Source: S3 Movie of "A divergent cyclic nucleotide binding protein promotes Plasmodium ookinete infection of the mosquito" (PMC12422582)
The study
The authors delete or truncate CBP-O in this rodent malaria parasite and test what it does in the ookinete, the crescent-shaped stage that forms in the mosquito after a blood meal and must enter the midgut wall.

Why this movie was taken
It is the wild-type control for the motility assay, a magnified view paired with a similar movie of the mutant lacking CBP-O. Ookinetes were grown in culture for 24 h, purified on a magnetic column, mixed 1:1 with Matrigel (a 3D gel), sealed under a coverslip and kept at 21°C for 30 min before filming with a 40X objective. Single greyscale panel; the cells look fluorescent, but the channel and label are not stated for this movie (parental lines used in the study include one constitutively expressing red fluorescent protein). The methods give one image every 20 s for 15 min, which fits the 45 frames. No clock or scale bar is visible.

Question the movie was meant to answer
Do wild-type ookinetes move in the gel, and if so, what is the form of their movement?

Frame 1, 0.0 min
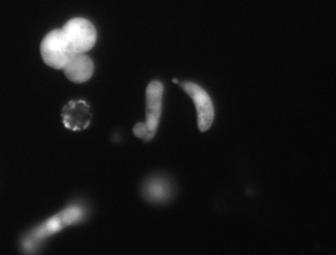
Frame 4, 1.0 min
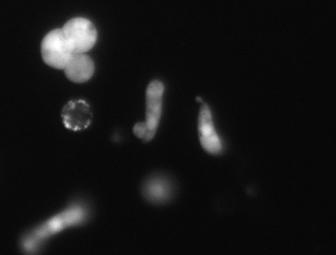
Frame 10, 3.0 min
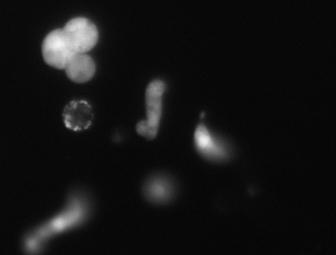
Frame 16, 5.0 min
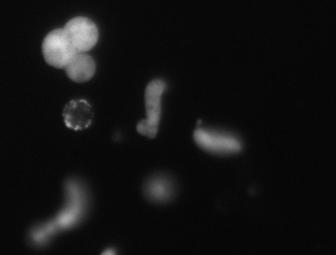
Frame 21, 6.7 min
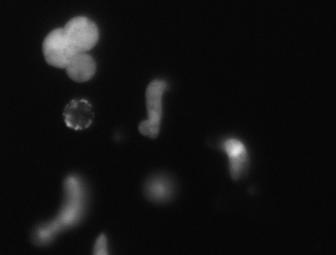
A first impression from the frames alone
Bright spot stays nearly fixed in the gel while the body advances past it, then reappears near the front. The notes treat the bright spot mainly as one internal landmark brightened by tilt. By eye, from about 1.7 to 5.0 min it hardly moves relative to the gel, while the bead closes roughly half its distance to the spot and the front moves away from it. The summed bead-to-spot and spot-to-front distance stays roughly constant in projection. The spot thus shifts from mid-body to near the rear, fades at about 5.3 min, and brightness reappears near the front at 5.7 min and at the elbow at 6.0 min. From about 7 min a spot again keeps a near-constant distance from the front. A single internal landmark does not easily explain all of this. Inference: there may be two features, an internal mid-body one and a place-fixed one where each body part tilts steeply or squeezes as it passes a fixed gap or adhesion site. Tilt of a curved cell plus defocus is the main alternative, and the distances are rough.

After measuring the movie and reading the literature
Stalled bright spot probably reflects a tilted parasite
In one wild-type malaria ookinete a bright spot stays put in the gel on three occasions while the ends of the cell keep moving; this is best explained by the curved cell tilting steeply into depth along its corkscrew path, not by a squeeze point, though this single-plane film cannot prove it.

An ookinete glides along a corkscrew path with a curved body. The first reader saw that, as one wild-type cell turned into depth, a bright spot stopped in the gel although both ends kept going, then faded and reappeared near the front.

This is in the pixels, in one cell and three stalls. In frames 6-16 the spot moves 1.2 px net, the rear bead 16.7 and the front 21.5; bead-to-spot distance halves. In frames 1-4 the same spot had travelled 32.5 px with the body. At frames 17-18 the brightest point jumps to near the tip. A second stall follows (frames 19-24) and a weaker third (37-45). Drift, bleaching, saturation and repeated frames do not explain it.

The cause is inferred: no depth images and no nuclear or gel marker exist. The best account is tilt and blur of a curved cell on a helical track, but my focus test was mixed. In the first stall the body goes from sharp rear to blurred front across the spot; the second fits only in part, the third does not show it, and late in the first stall the spot itself blurs. So I cannot cleanly separate successive body parts brightening at one steep stretch of track (favoured) from one mid-body landmark travelling mainly in depth. The jump to the tip does show that one landmark cannot be the brightest point throughout.

Other cells help. In S4 (mutant) one cell is clear: a round sharp disc stays put for 4 min, then an ookinete tips out of it; a second is consistent. In S3 a second cell holds a bright disc at its tip while its visible shaft shortens; a third moving cell shows none. A toy model, chosen not fitted, gives the stall and the jump without squeeze or nucleus.

A fixed squeeze or attachment ring is the interesting rival, since Toxoplasma in Matrigel has one and stationary constrictions are cited for ookinetes in the midgut. I found no narrowing at the spot, nor a lasting waist when the cell was in focus, but blur weakens the first test and most in-focus frames lie outside stalls. A ring that does not narrow the cell stays possible.

The source paper reports left-handed helical motion and says its videos are 2D, without mentioning the spot. The helical path and corkscrew body are established. What remains is a caution, shown here for these few cells: the brightest point of an ookinete in single-plane film can pause and jump while the cell keeps moving.

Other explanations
1. Single landmark moving in depth: version (b) above, about 30%. For: the stalled spot is continuous with the mid-body spot before frame 6 and after frame 24, and it blurs late in the first stall as a sinking object would. Against: it cannot explain the tip brightness at frame 18, nor the S4 disc.
2. Squeeze through a fixed gap or adhesion ring, about 6%. For: stationary constrictions exist in Toxoplasma in Matrigel (PMC9839348). Against: no narrowing at the stalled spot (mean width 15.7-16.2 px in the first two stalls and 14.4 in the third, against 14.1 and 13.3 px while travelling). Blur and tilt inflate the stalled widths, so this test is weak. In the in-focus frames 24-39 an edge-based width finds no lasting waist, one slight dip at frame 29, and does see the thin rear neck; but most of those frames are outside stalls. A ring without narrowing is not excluded.
3. Nucleus or cytoplasm moving inside the cell, about 3%. Against: the mid-body spot is back at 0.4-0.5 of the axis in frames 30-36. No nuclear label, so untested directly.
4. Drift, bleaching, saturation, repeated frames, under 1%: measured.

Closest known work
Nearest for the motion: PMC4286792 (passages opened). Wild-type P. berghei ookinetes in Matrigel follow left-handed helices (radius 2.2 um, pitch 12.6 um) and are themselves corkscrew-shaped. Same organism, gel and motion; a place-fixed bright spot is not described in the passages read.
Nearest for a place-fixed feature: PMC9839348 (passages opened). Toxoplasma constrictions stay fixed in Matrigel as the parasite passes and re-form at the front; it also cites stationary annular constrictions on ookinetes in the mosquito midgut (Freyvogel 1966; Zieler and Dvorak 2000; Vlachou 2004; not opened). Differs: narrowing and inward force there, brightness only here.
PMC7471008 (passages opened): recalls temporary ookinete constriction in the microvillus network and spiralling.
PMC6893294 (abstract only): constriction at host-cell invasion.
What is left as new: only the caution that the brightest point in single-plane film can stall and jump.

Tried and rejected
Half-maximum width map showed an apparent waist just ahead of the spot in frames 25-39; rejected because the bright spot raises the half-maximum, and a constant edge threshold removes it bar a slight dip at frame 29. Focus test: clear for the first stall only, so focal-plane crossing is no longer claimed for all three. First tracking of the bottom-left disc merged it with its shaft and the rear-blob tracker jumped; redone for the tip in a check. S4 drift from one reference drifted to 8 px in late frames; with three references in a check two agree within about 1 px to frame 9 and 1.7 px at frame 13, the third lost lock. The S4 left cell was therefore not scored. Bead not trackable in frames 21-35.

